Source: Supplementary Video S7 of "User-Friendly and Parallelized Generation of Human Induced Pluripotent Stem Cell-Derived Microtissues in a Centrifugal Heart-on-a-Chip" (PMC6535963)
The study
The authors build a chip in which centrifugation loads heart muscle cells, derived from human induced pluripotent stem cells (line GM25256), into dog bone-shaped chambers. The tissues are perfused with medium through a porous membrane, and their beating is measured from bright-field video.

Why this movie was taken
It is part of a drug test on one tissue, filmed before, during and one day after 1 µM isoproterenol (a β-adrenergic agonist) given in the medium on day 6. This is the day 7 recording, after washout. Top left: bright-field video of the tissue in its channel. Top right: the same video with red arrows showing local motion computed by optical flow (OpenHeartWare software). Bottom: spatially averaged speed (µm/s) against time (s); a red dot marks the current time. No fluorescent marker is used. Videos were captured at 17 frames per second; the trace covers about 12 s. Scale bar 150 µm.

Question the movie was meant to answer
How does the tissue move one day after the drug, and at what rate and in what pattern does it beat?

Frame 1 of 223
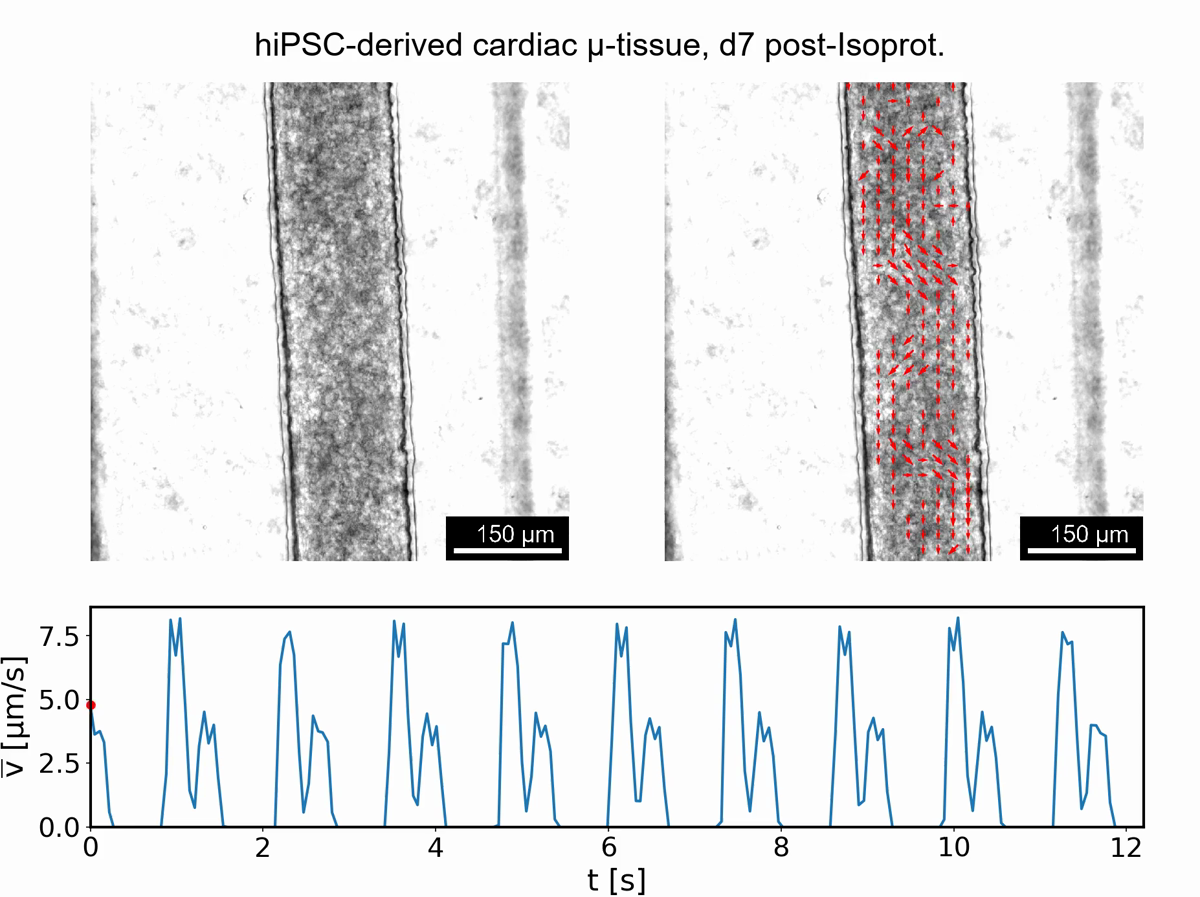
The tissue is early in the relaxation of a beat as the recording opens. It is a strand of heart muscle cells made from human iPSCs, packed by centrifugation into the narrow shaft of a dog bone-shaped chamber, roughly 160 µm wide. In such tissues, spontaneous depolarisation spreads through gap junctions; calcium entry triggers further release from the sarcoplasmic reticulum, sarcomeres shorten, and calcium reuptake lets them lengthen again. Isoproterenol, acting through β-adrenoceptors, cAMP and PKA, normally speeds pacing and calcium cycling. This day 7 recording asks how the tissue beats after washout, though judging recovery needs the earlier recordings.

The full trace is already drawn: nine complete beats come about 1.3 s apart, 46 to 47 per minute, with even spacing and no skipped beats. Each has a fast phase near 8 µm/s, most likely contraction, then a slower one near 4 µm/s, most likely relaxation, then rest at zero. Speed carries no sign, so both phases read as positive. The present value, about 4.8 µm/s, fits the fastest part of the second phase. Cells along the whole visible strand are moving together, mostly along its long axis toward the lower end, with oblique patches that probably reflect local differences in cell alignment or stiffness.

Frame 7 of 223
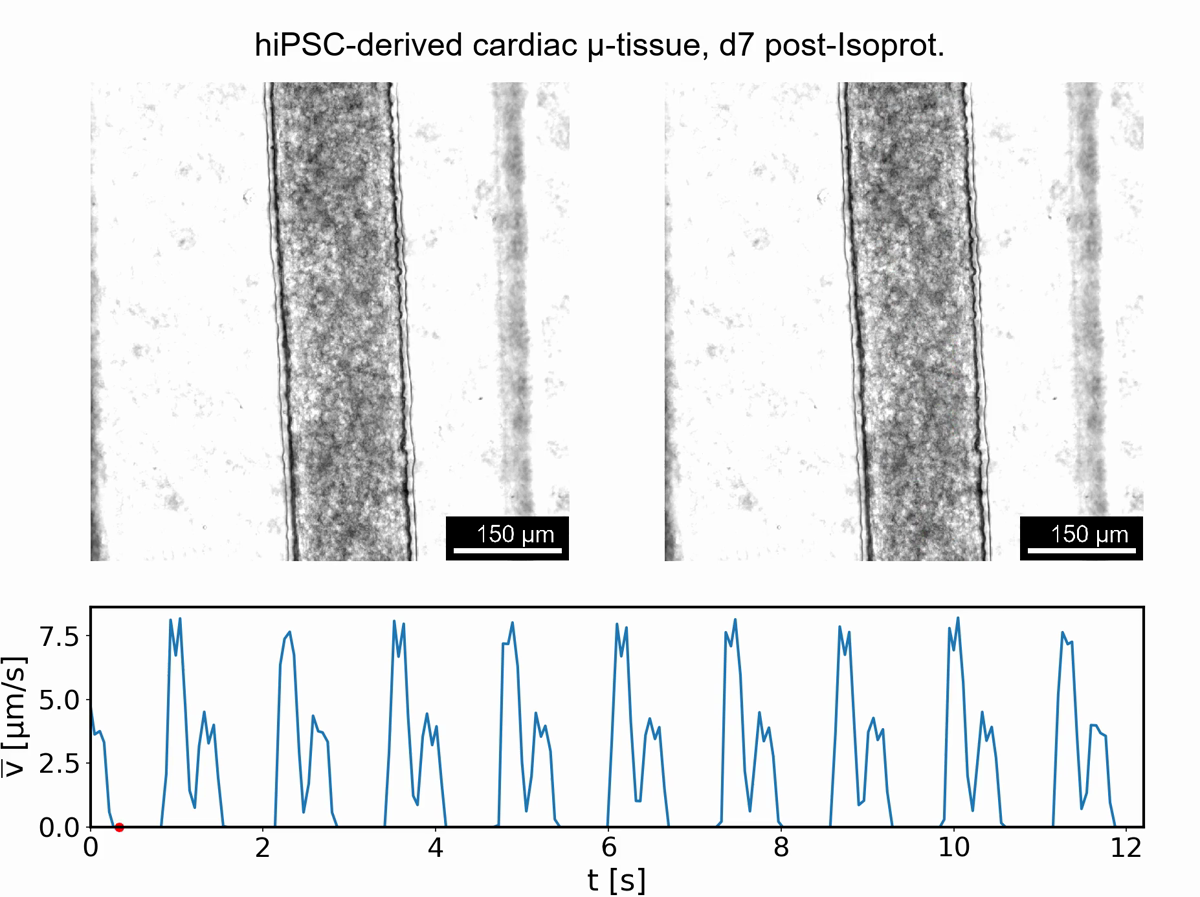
The tissue completes its relaxation and enters mechanical rest, and it does so in two steps. Cells that were moving toward the lower end slow and then reverse: within about 0.1 s most axial motion, above all in the upper third, points toward the upper end as cells return to their resting positions. Parts of the strand, or tissue beyond the view, probably relax at slightly different times, so whichever still holds tension briefly drags its neighbours. During this phase SERCA and the sodium-calcium exchanger are probably clearing cytosolic calcium, cross-bridges detach, and elastic recoil of titin and the surrounding matrix restores cell length.

Mean speed holds near 3.5 µm/s for about 0.15 s through this reversal, then drops to 0.6 and reaches zero by about 0.3 s. The last detectable movement persists in small patches near either edge at mid-strand, and in a few cells at the lower end, probably where cells relax later or are pulled by neighbours.

The strand is now still, meaning below the motion-detection limit. The trace shows this rest lasting until about 0.8 s, when pacemaker-like cells have presumably depolarised to threshold, although no electrical signal is recorded here.

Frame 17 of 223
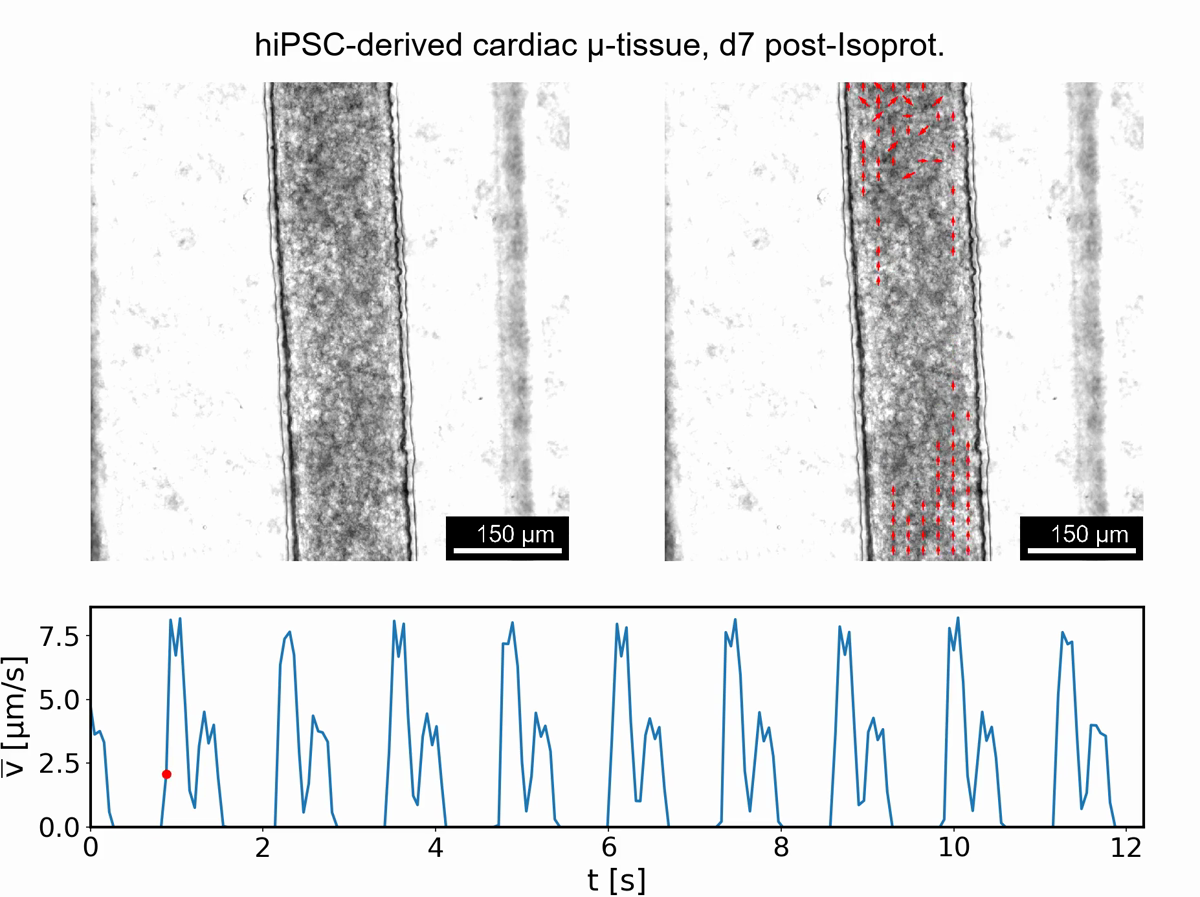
The tissue leaves rest and begins its next contraction. It stays still for about half a second, then mean speed reaches 2.1 µm/s at about 0.9 s, on the steep rise to 8 µm/s. Because this fast phase starts from rest, it is very probably active shortening, as calcium released from the sarcoplasmic reticulum binds troponin and lets cross-bridges form.

Detectable motion starts near both ends of the visible strand while most of the middle stays below detection. At both ends cells move mainly the same way, along the axis toward the upper end, with oblique and transverse patches in the upper third. The first step is a shift of about 0.1 to 0.3 µm in most regions, with almost no approach between upper and lower regions. The visible strand is therefore first drawn along almost as a unit, perhaps by cells beyond the view that pull slightly earlier or harder.

This need not mark where the beat began. In older, paced sheets of human iPSC heart cells, excitation travels at about 0.2 m/s [PMC7511828]; even at a tenth of that it would cross this roughly 650 µm segment within one frame. Uneven tension, stiffness or anchorage is a likelier cause.

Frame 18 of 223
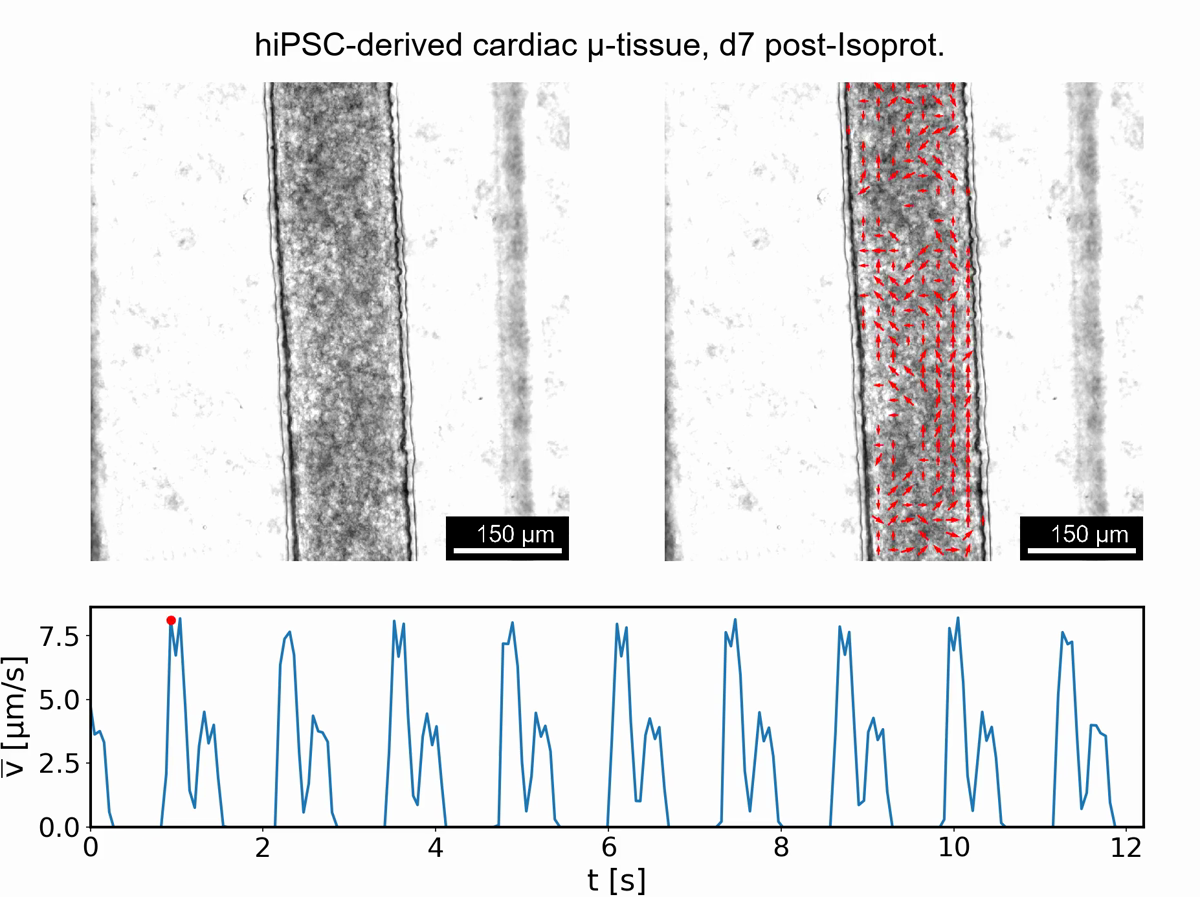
The tissue is now contracting at close to its peak speed: mean motion rises from 2.1 to about 8.1 µm/s in roughly 0.06 s. The previously still middle has joined in within one frame interval, which fits nearly synchronous excitation through gap junctions followed by cross-bridge cycling in most cells. Cells move only about 0.45 µm per frame on average, and up to about 1.5 µm along one lower flank, so the strand's outline barely changes.

Shortening is uneven. Cells along one edge of the lower two-thirds slide together along the axis toward the upper end, while mid-strand neighbours move obliquely or sideways toward the opposite edge, probably because their myofibrils are less well aligned or their anchorage differs. In the upper third directions are mixed, and on one flank cells have begun to turn toward the middle. A small patch between these two regions hardly moves; it may lie where the opposing movements meet rather than being a non-contracting region.

This single step does much of the work: it brings the upper and lower regions about 0.8 µm closer and carries cells about 0.65 µm from rest on average. Most shortening is therefore made during this first burst of speed.

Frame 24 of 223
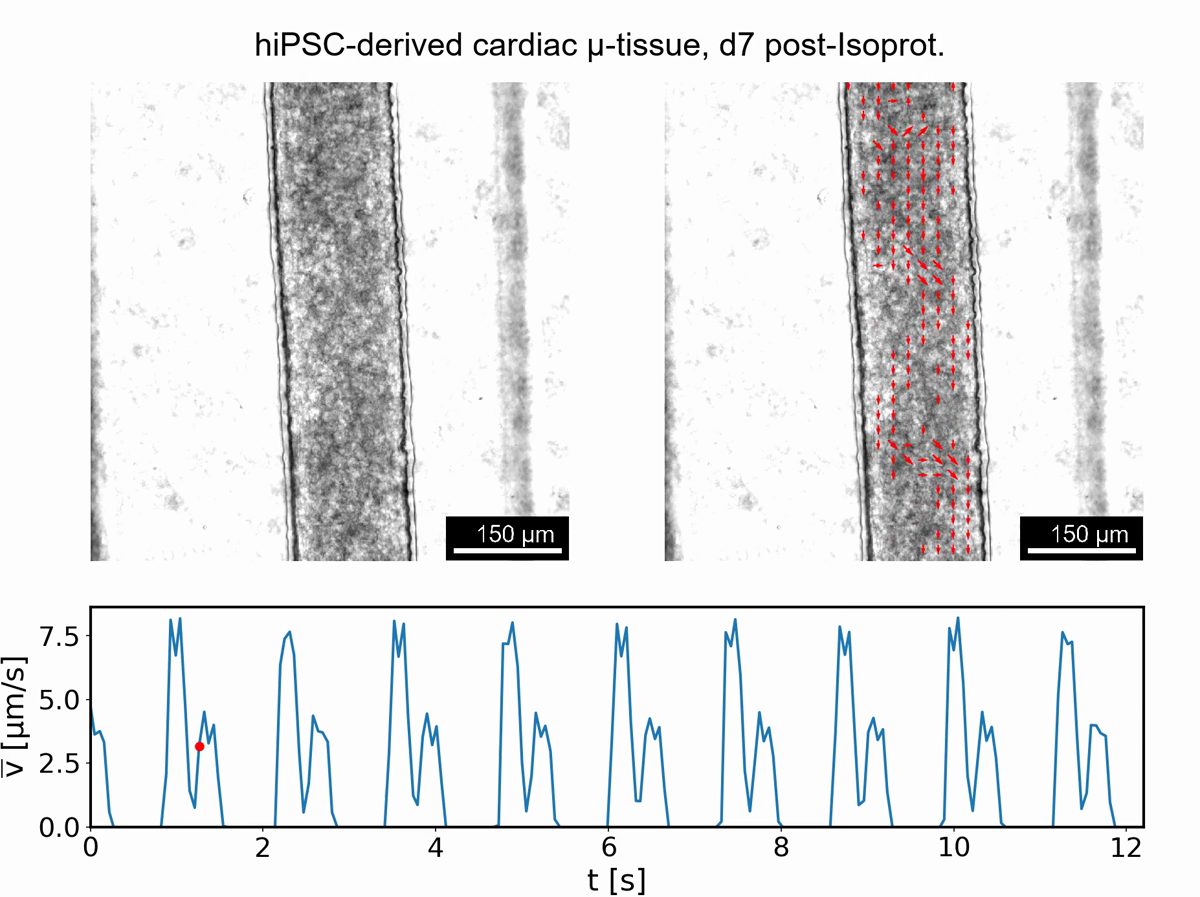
The tissue has held its shortening for about a quarter of a second and is now beginning to relax. Mean speed stays near 7 to 8 µm/s for about 0.12 s, falls to about 0.8 at 1.2 s and climbs back to 3.2. Through most of this time cells stay 0.63 to 0.70 µm from rest on average, with upper and lower regions about 0.9 µm closer over some 240 µm. That is under half a percent, so the strand works almost isometrically, probably against its anchorage and matrix.

The second burst of speed is therefore mainly rearrangement under tension rather than further shortening. Cells along the lower flank that had slid up to about 1.8 µm toward the upper end slip back, while many mid-strand cells move sideways. Uneven force along the strand probably settles in this way, and the speed minimum marks the end of that settling. Calcium reuptake has presumably already begun.

The upper third largely stops first. When motion resumes it is among the first to move, but toward the lower end and further from its resting place, so its cells are probably being pulled by neighbours rather than lengthening freely. The quiet patch moved within the next frame or two, which suggests a short local delay or a moving balance point.

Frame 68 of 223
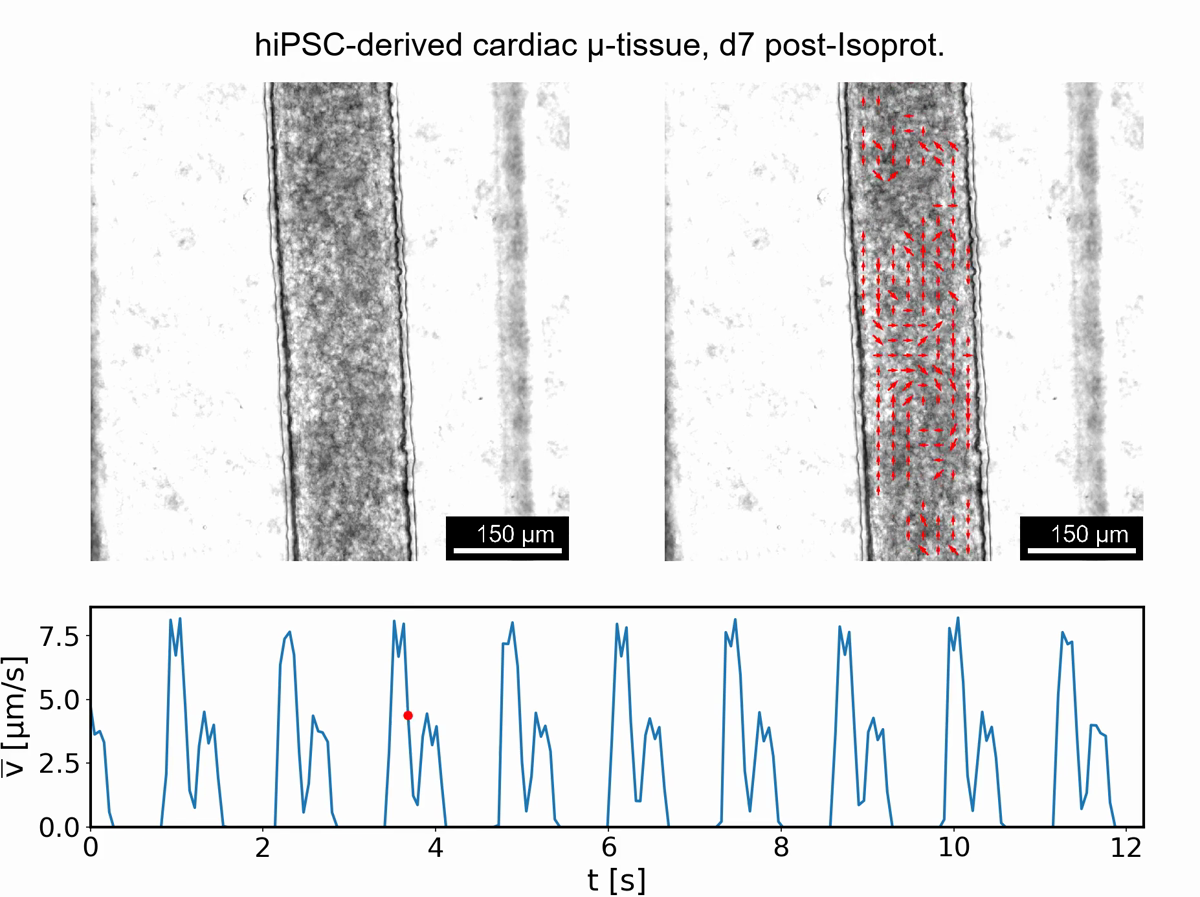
The tissue has finished that relaxation, completed another full beat, rested for about half a second and shortened again, so its rhythm is unchanged. Both relaxations ran in the two steps seen at the opening: a shift mainly toward the lower end, then a return toward the upper end into rest. The tissue is now late in contraction, near its greatest shortening, and mean speed has fallen from about 7.9 to 4.4 µm/s as the rearrangement under tension dies down.

Beats repeat in space as well as time. As the first contraction slowed, the same regions were still moving: mid-strand cells, many of them sideways, and a small group near the lower end, with much of the upper third already quiet. Such repeatability favours stable differences in cell alignment, stiffness or anchorage, perhaps with a consistent activation route.

The quiet upper-third patch also returned at peak speed, so it is probably a persistent feature, with later onset and earlier stopping. Peak speeds differ slightly between beats, but cells reach the same mean distance from rest each time, about 0.70 µm. The differences therefore come from sampling at about 18 frames per second and are no evidence of alternans.

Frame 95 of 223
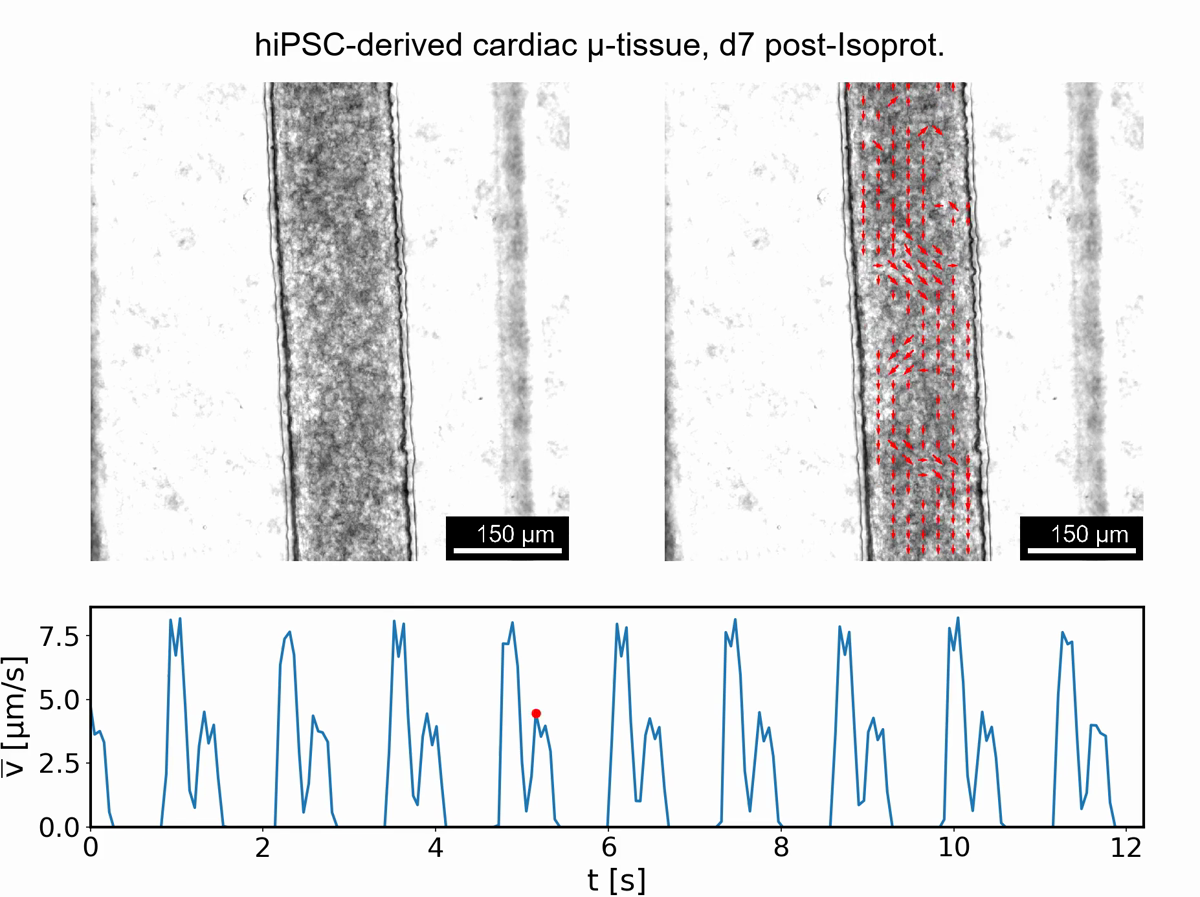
The tissue has relaxed, rested, contracted once more and is now near its fastest motion in relaxation, so its beating is unchanged. This beat began about 1.3 s after the last. Speed reached 8 µm/s during contraction, dipped to about 0.6 at the turnaround and is now about 4.5. Motion is mainly axial and toward the lower end, with oblique patches mid-strand and still areas near the edges. The upper third again moves early, in the same direction as before, supporting a stable regional pattern.

Relaxing at roughly half the speed of contraction fits force decay limited by calcium removal and cross-bridge detachment, with elastic recoil returning the cells.

The two phases last about equally long, so cells cover only about half as much path in relaxation (roughly 1 versus 1.8 µm). This does not mean that half the lengthening is hidden. In the fast phase many cells slide one way and partly back, which adds path without adding distance from rest. When detectable motion ended in the last relaxation, cells lay within about 0.1 µm of rest, from 0.7 µm at full contraction, and settled over the next 0.1 to 0.2 s. The rest therefore begins with a small relaxation tail of about a tenth.

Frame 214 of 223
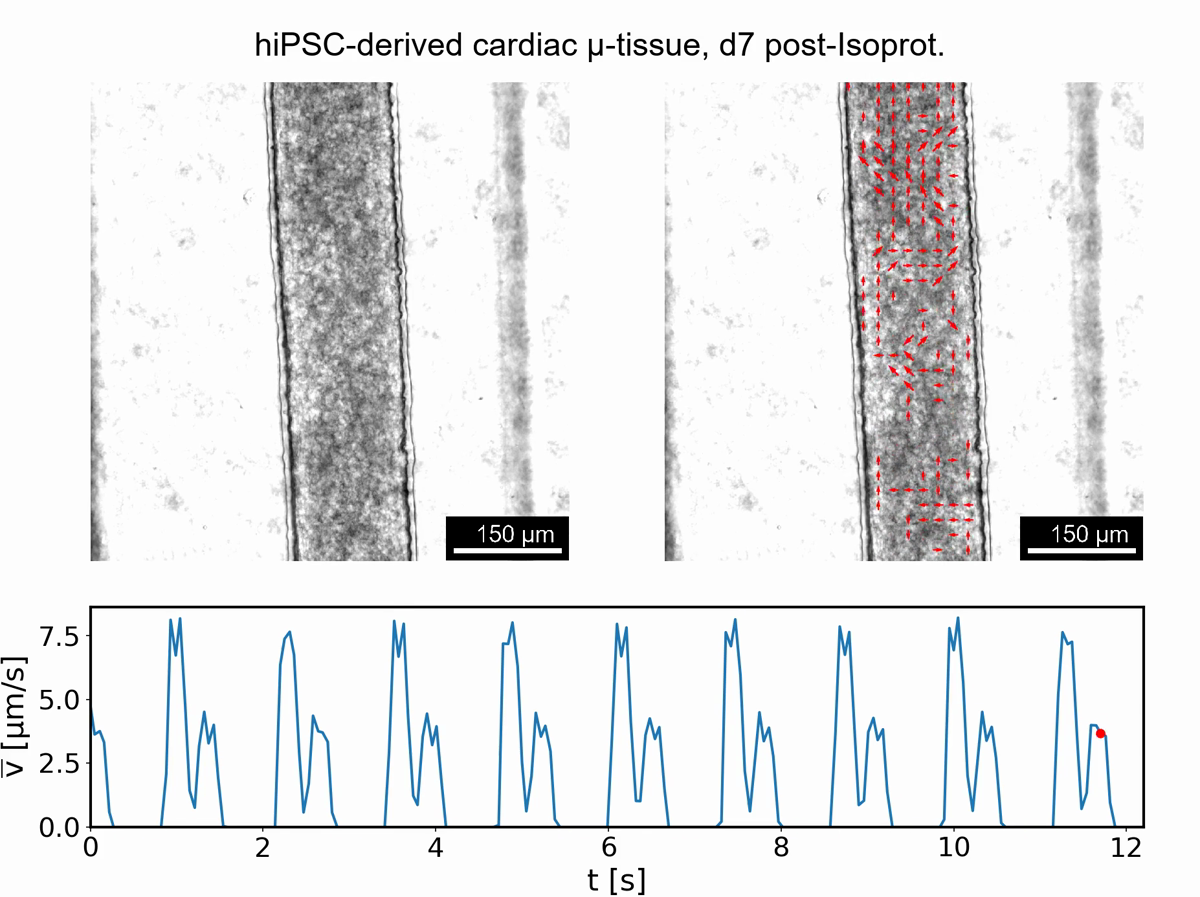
The tissue is in the later part of relaxation after its ninth beat, and its rhythm has held. Since the last note it has completed four further full cycles and contracted again, still about 1.3 s apart, with no skipped, extra or failing beats. In every beat cells reach nearly the same mean distance from rest, 0.68 to 0.70 µm. Such regularity suggests stable pacemaking and calcium cycling one day after washout, though it cannot show on its own whether the rate has returned to its pre-drug value.

Mean speed is about 3.7 µm/s. The strand has just made its early shift toward the lower end and is now returning. Cells in the upper third move widely, mostly axially and away from the middle, back toward their resting places; a mid-strand band moves sideways, and the lower third moves only in patches. Recovery is therefore regionally staggered, probably reflecting uneven stiffness, coupling or force decay.

The contraction before it repeated the familiar sequence as well: along one lower flank, cells moved toward the middle and then back while mean speed was still about 7 µm/s, so the fast phase again combined shortening with sliding under tension.

